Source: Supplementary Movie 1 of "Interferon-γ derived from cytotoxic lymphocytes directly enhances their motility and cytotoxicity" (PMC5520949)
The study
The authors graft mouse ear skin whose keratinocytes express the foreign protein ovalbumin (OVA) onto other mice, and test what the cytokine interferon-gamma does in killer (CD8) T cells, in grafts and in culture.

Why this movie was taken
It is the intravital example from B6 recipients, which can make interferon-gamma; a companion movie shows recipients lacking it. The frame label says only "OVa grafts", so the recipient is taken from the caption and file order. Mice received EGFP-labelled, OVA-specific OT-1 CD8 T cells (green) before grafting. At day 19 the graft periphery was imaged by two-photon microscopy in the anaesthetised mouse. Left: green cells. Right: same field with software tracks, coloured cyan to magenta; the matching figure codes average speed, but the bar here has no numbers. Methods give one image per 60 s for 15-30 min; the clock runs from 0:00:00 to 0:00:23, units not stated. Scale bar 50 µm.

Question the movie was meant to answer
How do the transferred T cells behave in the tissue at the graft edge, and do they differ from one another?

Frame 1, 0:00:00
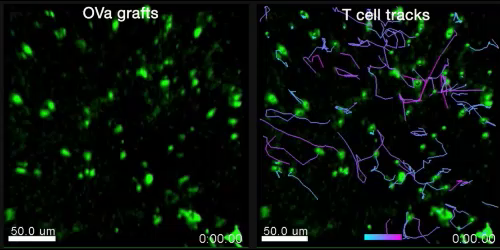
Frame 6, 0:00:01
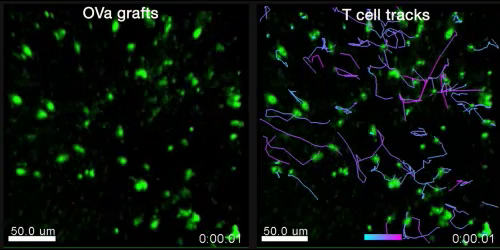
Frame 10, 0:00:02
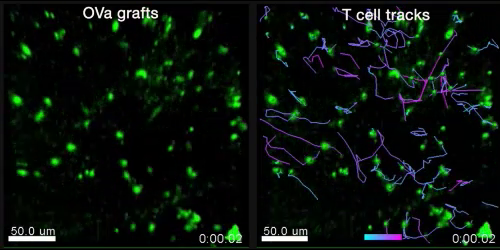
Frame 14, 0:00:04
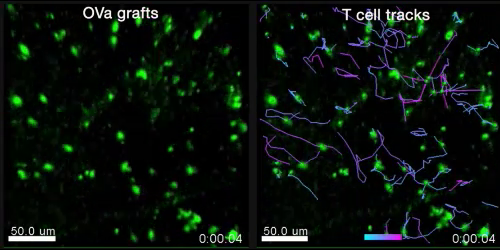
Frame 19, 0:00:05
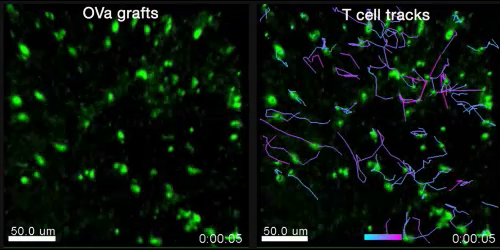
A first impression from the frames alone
An elongated T cell seems to shuttle out and back along one short line, turning twice at nearly the same point. Followed across the close-ups, the cell first moves toward the left edge (0:00:00-0:00:07). It then backs slowly inward and downward by roughly 20 µm (0:00:07-0:00:17), returns along nearly the same line by 0:00:20, and starts away again by 0:00:23. Both turns near the large fixed body fall within a few micrometres of one spot, still about 20 µm short of that body. The cell stays elongated, mostly along the line it travels. My notes read the pieces as unrelated steps (approach, halt, back-off). Repeated reversal on one line is inference, but it suggests one-dimensional confinement by a fibre, perivascular slot or nerve, or a tether to an unseen partner, rather than free random search. Crawling T cells are known to follow matrix and vessels, but none is labelled here.

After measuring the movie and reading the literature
A T cell shuttling along one short line
In skin at a healing graft, one killer T cell goes out, back and out again along almost the same 25-micrometre line in about 20 minutes, and one cell in the companion movie does much the same, but nothing in the images shows what guides them and chance or movement in depth is not ruled out.

The first reader's observation holds for one cell, 1 of 16 mobile tracks. A green T cell near the left edge leaves a touching pair, crawls outward until 0:00:07, retraces inward until 0:00:17, goes out again by 0:00:20 and then leaves, partly sideways. The path spans 25 µm, its first axis holds 95-97% of the variance, and later legs pass within about 3 µm of earlier ones. The two outer turns are 1.9 µm apart, about 21 µm from the large fixed body. That body stays put, and after the opening contact no other cell comes within 17 µm. The authors' overlay draws the same narrow path.

What it means cannot be told. The decisive tests, the raw z-stack and a fibre or vessel label, are not available. Turning twice is ordinary: 19% of simulated persistent walks do it, against 2 of 16 real tracks. Being as straight, long and narrow as this cell is rare, 0.24% of walks, or about 4% across 16 tracks; a looser standard gives about 14%. Chance is therefore a live rival.

One cell in the IFN-gamma-deficient companion movie, checked at all 23 time points, reverses four times over 19 µm with linearity 0.96. Shuttling is thus not a one-off, but one cell in each movie says nothing about IFN-gamma.

Two warnings remain. First, these are projected volumes. Smeared cells in Movie 1 fan out from a region whose fitted centre predicts 47° at this cell, against 45-49° measured, and the cell looks larger and brighter at the outer end, as movement in depth would. But that fit failed its control in Movie S2 by about 50 pixels, and an image-centre origin predicts 21°. The still body is tilted the same way, so elongation along the line is weak evidence of guidance. Second, Figure 2d draws what I take to be the same track as two legs about 6 µm apart. Static cells there carry vertical tracks of about 11 µm, so common drift may explain much of this gap.

The paper plots the track but reports only population speed, length and displacement. Back-and-forth effector T cells are described in inflamed lung (PMC5647329), and T cells following dermal fibres are known (PMC7393769). I call this a real, fairly ordinary behaviour and a new case of a known kind. A fibre, vessel, nerve or tether remains a guess.

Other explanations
1. Chance reversal of a persistent random walk (about 25%). For: reversal counts in this movie are no higher than simulated; 4-14% for one such cell by the standards above. Real walks with pauses and cell-to-cell variety, not modelled, would probably retrace more often. Against: close path reuse; a second case in Movie S2, where 3 of 8 tracks turned twice against 10% simulated, though few and partly unverified.
2. Movement in depth seen in perspective (about 20% as the main cause). For: Movie S2 shows a perspective box. Static and faint cells in Movie 1 are smeared in a starburst whose fitted centre predicts 47±3° here, against a measured 45-49°. The cell is larger and brighter at the outer end (rho about 0.7), though the legs are not independent points. Against: in the Movie S2 control the same fit (142,179) missed the centre read from the box lines (about 127,128) by about 50 px, so it failed. An image-centre origin would predict 21°. The brightness dip at t11-t14 coincides with a darker display. In Movie S2 the shuttling cell's line (52°) lies about 37° from the box-centre radial.
3. Two cells exchanging places (under 5%): contact exists only at t0-t1.
4. Stage drift or breathing (excluded for the movie view by the still body).
5. Tether to an unseen partner: not testable.

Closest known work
Nearest, opened: PMC5647329, two-photon imaging of effector T cells in explanted inflamed lung; some 'moved back-and-forth for tens of minutes' before straight runs, with motion guided by lung vasculature. Same: repeated reversal over a similar time. Left as new: skin, transferred CD8 cells, and two single cells reusing one short line; no mechanism.
PMC7393769 (opened): Th1 cells crawl along fibronectin and collagen fibres in inflamed ear dermis. Same: skin, a possible guide. Differs: CD4 cells, labelled fibres, no shuttle in the passages read.
PMC5063845 (opened): review, T-cell motility closely follows fibres seen by second harmonic.
PMC5990596 (abstract only): CD8 T cells in pancreas, velocity and directionality enhanced along blood vessels.

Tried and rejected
Drift or breathing rejected (still body). The first trackers lost this cell at t14-t16; those failed on the known case, so the simulations built on them were replaced by a rerun with the corrected tracker. Its figures are less favourable: 19% rather than 11% of walks reverse twice. The greedy follower of the Movie S2 cell jumped to a neighbour and was replaced by the drawn track. Faint-background texture gave only weak local orientation and no guide. The perspective-centre fit failed its Movie S2 control, so depth motion is neither proved nor excluded. Figure 2d was not used to calculate depth because its camera geometry is unknown.

